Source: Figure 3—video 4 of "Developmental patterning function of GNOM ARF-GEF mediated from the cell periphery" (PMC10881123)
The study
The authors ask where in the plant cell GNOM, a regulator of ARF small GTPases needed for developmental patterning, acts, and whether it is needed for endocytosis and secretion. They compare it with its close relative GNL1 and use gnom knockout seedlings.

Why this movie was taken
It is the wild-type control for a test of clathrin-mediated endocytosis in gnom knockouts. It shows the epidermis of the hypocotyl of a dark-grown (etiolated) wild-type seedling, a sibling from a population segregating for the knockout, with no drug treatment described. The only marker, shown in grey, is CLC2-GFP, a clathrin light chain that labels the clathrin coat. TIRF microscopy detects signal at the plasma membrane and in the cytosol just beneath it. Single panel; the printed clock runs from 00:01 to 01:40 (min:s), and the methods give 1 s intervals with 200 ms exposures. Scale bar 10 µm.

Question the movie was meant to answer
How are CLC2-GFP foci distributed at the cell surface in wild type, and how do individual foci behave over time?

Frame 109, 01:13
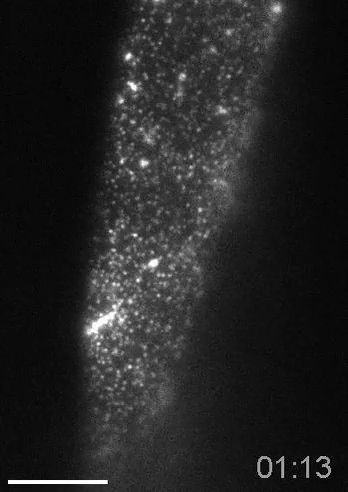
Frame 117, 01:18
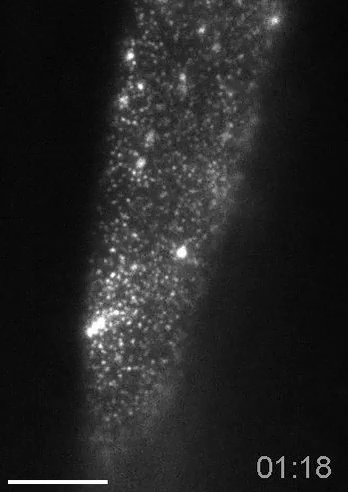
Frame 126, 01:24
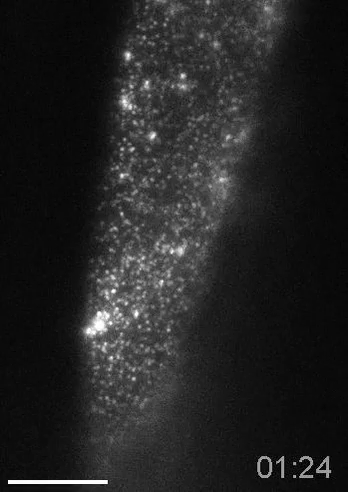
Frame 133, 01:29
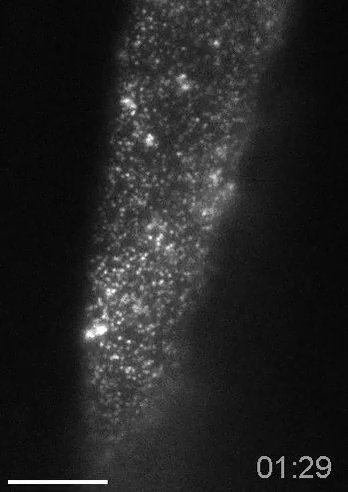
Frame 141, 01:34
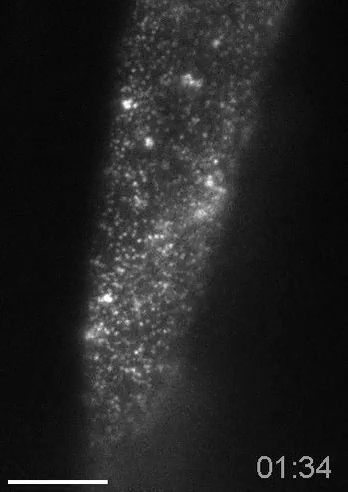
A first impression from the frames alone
The bar, the mid-cell bodies and the right-flank clumps may all lie along one oblique, cell-spanning strand. Seen: at 01:11-01:18 the lower-left bar points obliquely up the cell. The mid-cell body and the newcomer that surfaces at 01:14 lie within about 1-2 µm of its extension, and faint oblique signal continues toward the right flank at 01:13-01:14. At 01:20-01:25 the upper edge of the bright-foci zone runs along a similar oblique direction, and near 01:34 a hazy band of similar tilt joins mid-cell foci to the right-flank clumps. The notes treat these as separate local events. Inference: one cortical cytoplasmic strand or helical actin bundle could position them all, pressing compartments toward the membrane along its path. That would explain why bodies surface, line up and scatter there in turn.

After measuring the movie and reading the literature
Drifting haze band under the plant cell surface
In one plant cell, during the last 30 seconds of one movie, a broad slanting band of diffuse clathrin-marker haze builds up near the surface and shifts sideways; it is probably passing cytoplasm, but a focus or contact change is not excluded, and the bright bodies are not specially lined up along it.

The proposal was that the late bar, the mid-cell bodies and the right-flank clumps lie along one oblique strand. The tests it needs are alignment beyond chance, movement along the line, a persistent line, and a second marker. The first three came out against it. On the bar axis, body density is matched or beaten by 29.5% of 1,264 other lines; bodies wander rather than run along it; and the zone widens, shifts and steepens. The fourth, a cytosolic or actin marker, cannot be run.

What is seen, once, in one cell, is a slanting zone of haze. From about 65-75 s the local floor between bar and right flank rises, reaching 1.35 times the neighbouring strips. It persists when bright bodies are masked. It is 5-8 um wide and 11-20 um long. The right-flank end brightens last, as the bar end fades.

What makes the haze is less certain. If cytoplasm slid under the membrane, pits should keep their brightness while background is added. If the membrane came closer to the glass, pits should brighten too. Simulated versions of both were compared with the data. At 71-80 s the pits fit added haze; at 81-90 s they fit optical gain, with amplitude 19.8 and density up to 154 per 100 um2; at 91-100 s amplitude falls to 12.7 while the haze is at its strongest, which fits haze plus the loss of sharpness seen across the cell. Confidence ranges overlap, so this does not settle it. I favour passing cortical cytoplasm at about 55%, with contact change and deeper out-of-focus bodies at about 20% each.

In the four other movies opened, changing haze patches occur in all four, but none joins a bar, bodies and clumps. Their spots behave differently: nearly constant amplitude in mock GN-GFP; amplitude rising with the floor in WT and gn TPLATE patches (7.0 to 14.1; 12.3 to 18.8); and, in gn CLC2, fewer and dimmer foci in three of four patches. They are therefore not one proven phenomenon.

The source paper counts and times foci and says nothing of this in the parts read. The nearest paper opened, PMC13491243, already identifies larger CLC2-GFP objects as TGN and shows that CLC2 can be diffuse in the cytosol; mobile strands and streaming are known. What is left is an illustration that background in clathrin TIRF movies can change locally in seconds, which matters when foci are counted in small squares.

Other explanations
1. Local contact, tilt or evanescent-depth change (about 20%). For: amplitude 19.8 and density 154 at 81-90 s match gain as well as or better than haze; lower flank foci weaken (12.6 to 9.9) and far-field sharpness falls. Against: 71-80 and 91-100 s amplitudes are below the gain prediction while the floor is up; the band shifts and rotates.
2. Out-of-focus light from several deeper TGN/Golgi bodies (about 20%). For: late mottled clumps; mid-band foci-map patch. Against: excess stays outside a 1.2 um halo of bright bodies, though dim bodies would escape that mask.
3. One actin bundle or strand scaffolding every compartment (about 5%). For: newcomer close to the bar axis. Against: 29.5% of random lines equal it; no directed runs.
4. Bleaching, static stripe or display scaling (under 1%): would not give a late local rise with near-steady flanks.

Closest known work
Nearest: PMC13491243 (opened), same group, root TIRF: larger CLC2-GFP objects are TGN and are excluded from counts; CLC2 is diffuse in cytosol after CHC silencing. Same: the likely sources of bodies and haze. Left as new: only a recorded instance of a moving haze band in a wild-type hypocotyl cell.
PMC2504477 (opened): actin cables and organelle streaming in cytoplasmic strands; no clathrin.
PMC4411111 (opened): dynamic transvacuolar strands, including Arabidopsis hypocotyl; tonoplast marker.
PMC1190192 (opened): tobacco; strands reach the periphery and organelles furrow the tonoplast; no clathrin.
PMC5401915 (opened): plant endocytosis TIRF; passages read show no band.

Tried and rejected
My first reading, that foci inside the band are unchanged, was withdrawn after bootstrapping and spike-in controls. Scan on body-contaminated intensity did not isolate the band. Over-wide body mask in a check kept at most 6% of pixels and was redone. Edge tracking locked onto foci, so cell drift is not independently measured. Foci decorrelation showed no streaming signature in the band (lag-1 0.72-0.74 vs 0.60-0.72 in flanks); it had no positive control. First script failed on a missing module.

